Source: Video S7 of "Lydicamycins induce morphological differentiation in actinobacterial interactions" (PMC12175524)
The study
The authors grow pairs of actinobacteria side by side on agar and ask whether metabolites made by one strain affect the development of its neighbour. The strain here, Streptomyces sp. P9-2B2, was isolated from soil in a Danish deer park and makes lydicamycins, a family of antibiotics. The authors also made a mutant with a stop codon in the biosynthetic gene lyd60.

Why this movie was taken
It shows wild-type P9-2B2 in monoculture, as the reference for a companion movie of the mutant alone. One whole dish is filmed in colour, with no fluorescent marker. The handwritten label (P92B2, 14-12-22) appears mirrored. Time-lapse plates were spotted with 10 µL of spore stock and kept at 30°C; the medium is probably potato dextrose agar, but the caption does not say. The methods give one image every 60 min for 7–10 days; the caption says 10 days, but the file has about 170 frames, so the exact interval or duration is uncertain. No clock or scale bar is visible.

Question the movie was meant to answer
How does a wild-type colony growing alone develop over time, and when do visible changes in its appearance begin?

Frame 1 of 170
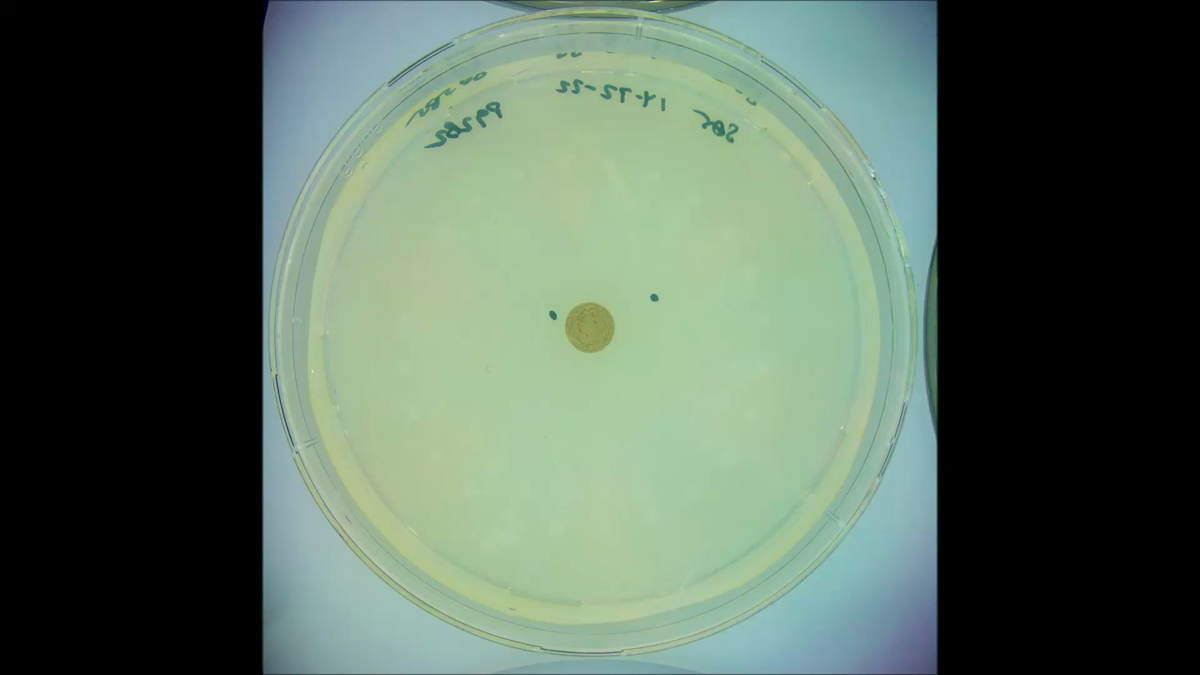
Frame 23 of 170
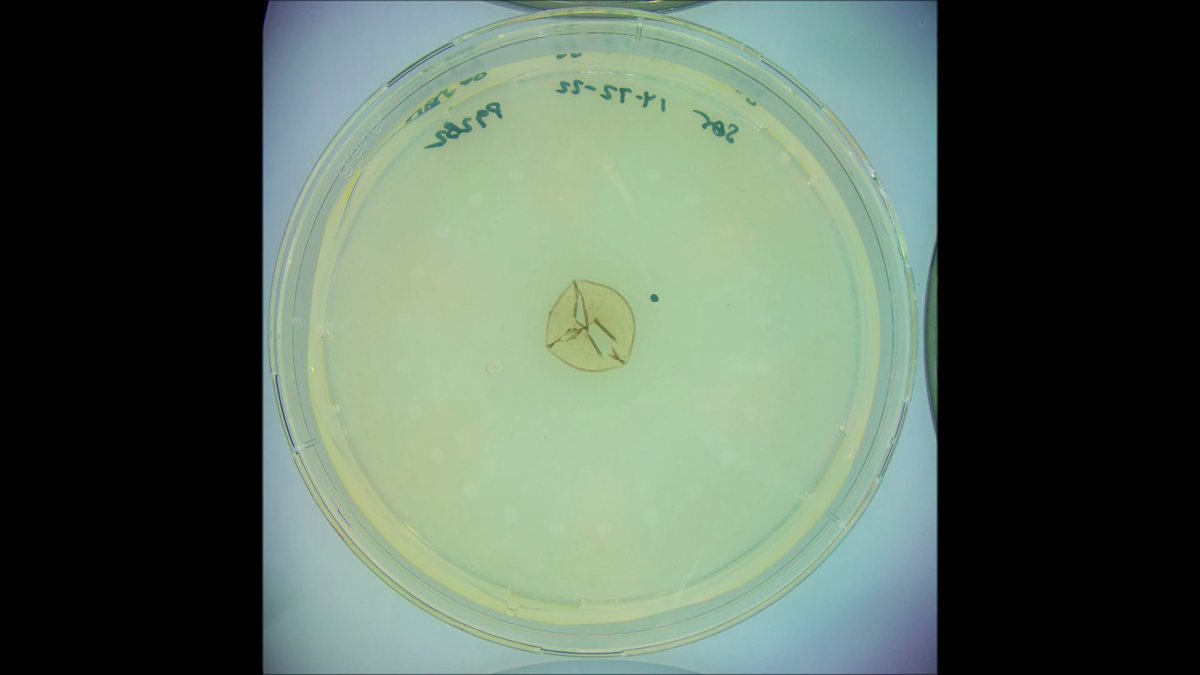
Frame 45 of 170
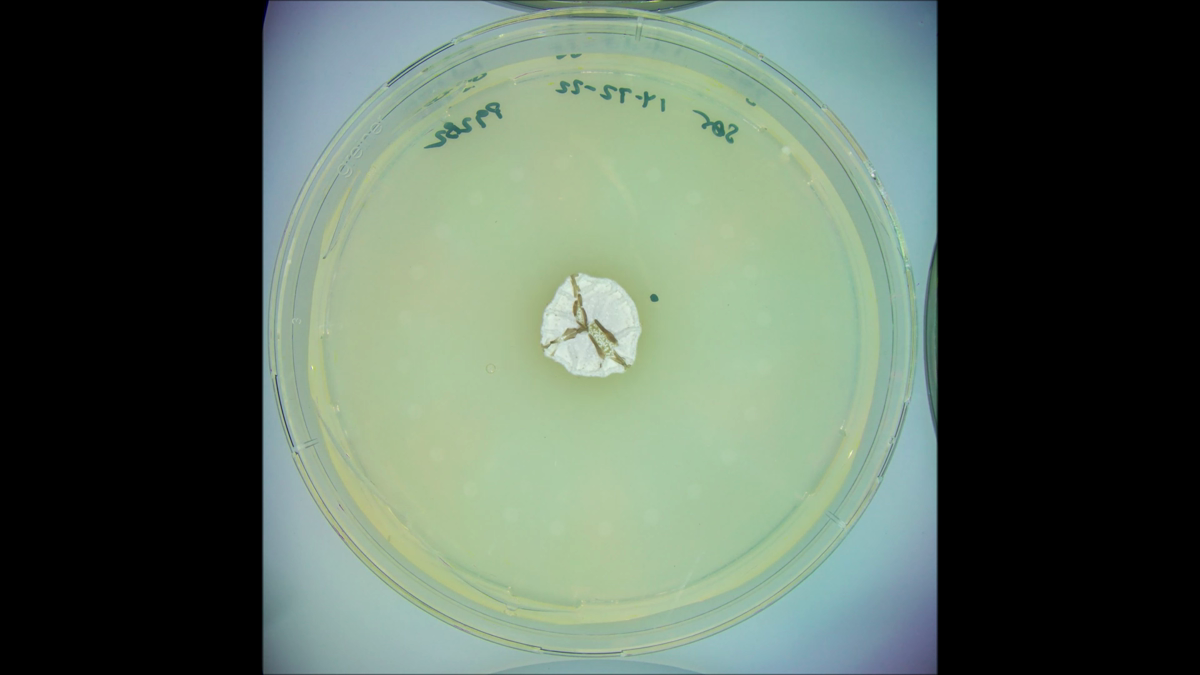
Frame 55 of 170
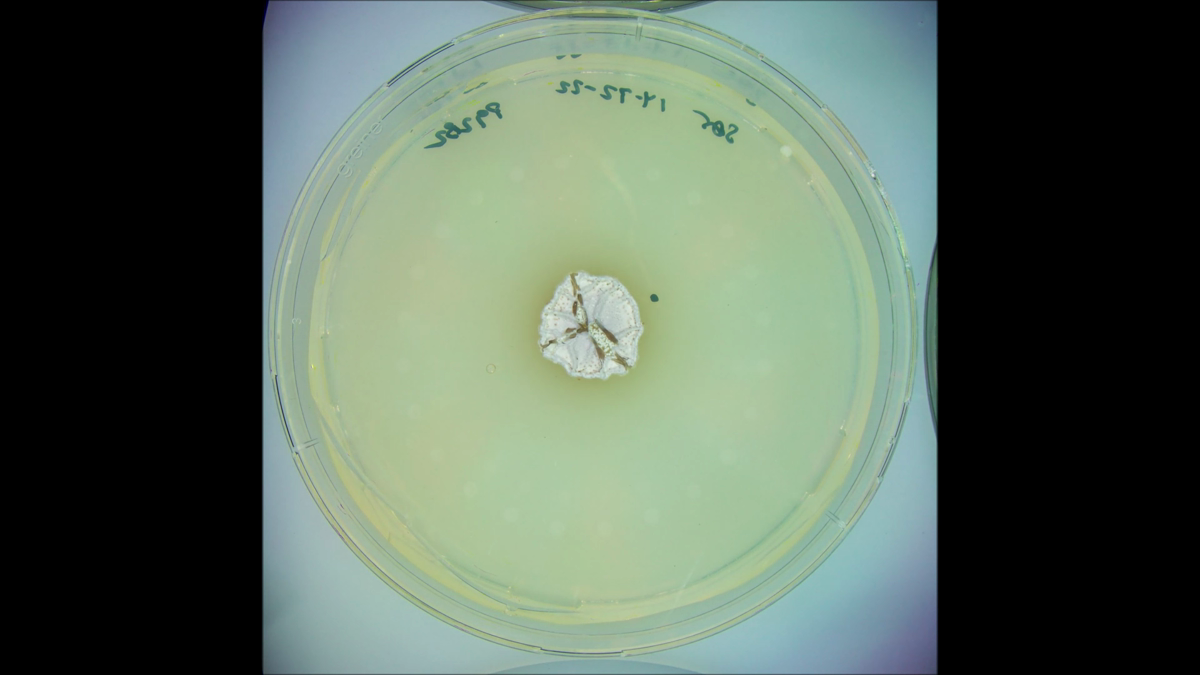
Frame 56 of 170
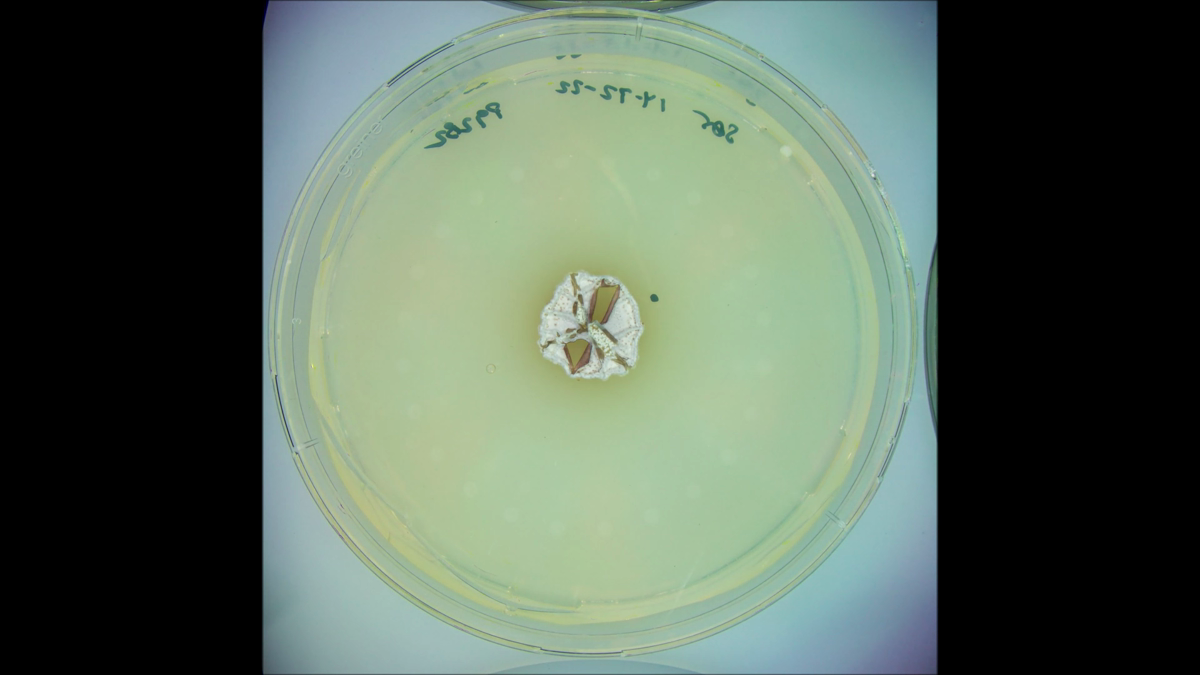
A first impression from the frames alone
The young mat dilates as a whole sheet and pales as its area nearly triples, so the spread may be mostly passive swelling or spreading rather than new biomass. Seen: diameter rises from about 7 to 12 mm (assumed 9 cm dish) in about eight frames. The wrinkles move apart with the rim, and the disc becomes much paler. Known: Streptomyces colonies usually widen by tip growth and branching at the margin. The late margin of this same colony advances only about 0.025 mm of radius per frame with a fixed interior, more than ten times slower. Inference: paling together with dilation is what would be expected if a fixed amount of material were thinned, for example by osmotic swelling of matrix, surfactant-assisted spreading, or germinating spores pushing one another apart. Growth throughout the mat is also possible.

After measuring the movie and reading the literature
Young Streptomyces mat stretches as one sheet
In all three wild-type spots that were tracked, a young Streptomyces mat slid outward over the agar as one stretching sheet before turning white; two sister movies show it gaining light-scattering material per unit area as it stretches, which fits growth better than passive thinning, though the cause is untested.

What could not be tested comes first. No killed-spore, biomass, agar-water or adhesion control exists in these files, so the cause of the spreading stays inferred.

The observation itself holds. The spotted disc is nearly static for seven frames, then enlarges from frame 8 to 2.6 times its area by frame 16 and 2.9 times by frame 20. It does not just creep at the rim. Its inner, middle and outer texture stretches by 13-15% from frame 9 to 10 while the rim moves 15%, and without allowing for motion the outer texture no longer matches. The centre stretches somewhat less overall, so some rim growth is added. Interior dilation appears in 3 of 3 tracked wild-type spots (main, S1, S5), in 0 of 2 mutant spots and in 0 of 3 spots of other strains.

The reading of mostly passive thinning is not supported, though not fully excluded. On this bright plate, integrated optical density disagrees between channels (red 0.86, green 1.33, blue 1.60), and the red result on its own would suit thinning. The pale mat hides over 90% of an ink dot's red contrast, so pale is not transparent.

The dark-background movies are more informative. During dilation, mean brightness per area rises in S1 (22.5 to 33.8) and S5 (21.3 to 33.2), so the total grows faster than area (x2.4 against x1.64; x3.5 against x2.25). In S5 brightening begins before the rim moves. Against this, one S2 spot keeps a flat core brightness while it spreads, and its total rises only slightly faster than its area. The simplest explanation is growth throughout a cohesive mat, diluting the dark inoculum among paler hyphae; water uptake may add to it. Brightness is not biomass.

Growth is not sufficient. S. coelicolor M1146 on the S5 plate brightens strongly without dilating. Cohesion or weak anchorage of the P9-2B2 mat is a plausible but untested difference. The lyd60 mutant also fails to dilate, but its spots look much sparser from frame 1 and grow as grains, despite stocks stated to be standardized. No role for lydicamycin can be claimed.

The paper mentions only 'observably different growth in the first 2 days' for the mutant; Figs 1, 4 and 5 do not plot dilation, and the supplementary images were not viewed. The nearest paper opened, on V. cholerae colonies (PMC5569112), already shows whole-colony expansion by swelling plus growth. What remains is a measured example in a hyphal bacterium: a new case of a known kind. Matched-density wild type and mutant on bead-marked agar would be the next test.

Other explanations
Passive swelling or thinning of fixed material (10%). For: paling with dilation, flat red OD, flat core in S2 spot 1. Against: per-area brightening in S1 and S5 and a rise before spreading.
Growth with osmotic matrix swelling as main driver (20%). For: abrupt onset; precedent in V. cholerae. Against: no direct evidence; water uptake and hyphal volume cannot be separated here, and both may act.
Surfactant or wetting spread (<5%). Against: texture and furrows are carried coherently (ncc mostly 0.8-0.98), with no fluid mixing or fingers. Surfactant lowering friction under a growing sheet is not excluded.
Marginal tip growth only (<1% for the three tracked wild-type spots). Refuted by interior tracking; it does describe the mutant in S8 (rim x1.16, interior 1.03).
Growth alone sufficient: rejected by 1 plate. M1146 in S5 goes 3.6 -> 63.5 in green excess (frames 1-25) with interior scale 1.05.
Imaging artefact: rejected. Background and control dot stable, static pairs give 1.0, neighbours on the same plates do not dilate.

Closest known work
Nearest opened: PMC5569112 (passages). V. cholerae colony biofilms expand by physical swelling of the whole colony plus increased cell doubling (diameter +16% without growth, +38% with growth). Same: whole-colony expansion with both contributions. Differs: unicellular, EPS-driven, tested with controls. What is left as new: whole-sheet dilation measured in a hyphal Streptomyces mat, about 1.4-1.7-fold linear in three spots, without a demonstrated mechanism.
Abstracts only: PMC12568390, M. smegmatis sliding (growth and reduced adhesion push cells outward on soft agar; not a coherent hyphal sheet). PMC9208754, adhesion and wrinkling in P. aeruginosa biofilms (flow channels). PMC9486643, biomass movement in B. subtilis colony biofilms. PMC1249576, early Streptomyces mycelium on agar (no dilation in the abstract).
Three Streptomyces-directed searches found no measured whole-mat dilation; they match titles and abstracts only.

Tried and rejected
Integrated OD on the bright plate as biomass: channels disagree. Ink-dot hiding as proof of thickness: weakened by the gap between dot and mat. S8 brightness sums: too near background. First crops of S5/S6/S8 were cut off or over-exposed, redone. Area thresholds in S1 and S2 before about frame 16 are unreliable, and S1 frames 20 and 28 have a brighter exposure, so S1 is now compared at 18 and 30, which lowers the earlier x3.8 (frames 16-30) to x2.4. S2 sums from frame 16 (x4.1, x3.9) include brightening before most of the spread. S5 cumulative scale 1.69 exceeds its rim ratio 1.56, an error of about 8%. Frame interval: whitening near frames 26-29 against the paper's 37 h suggests roughly 1.3-1.4 h (inference).

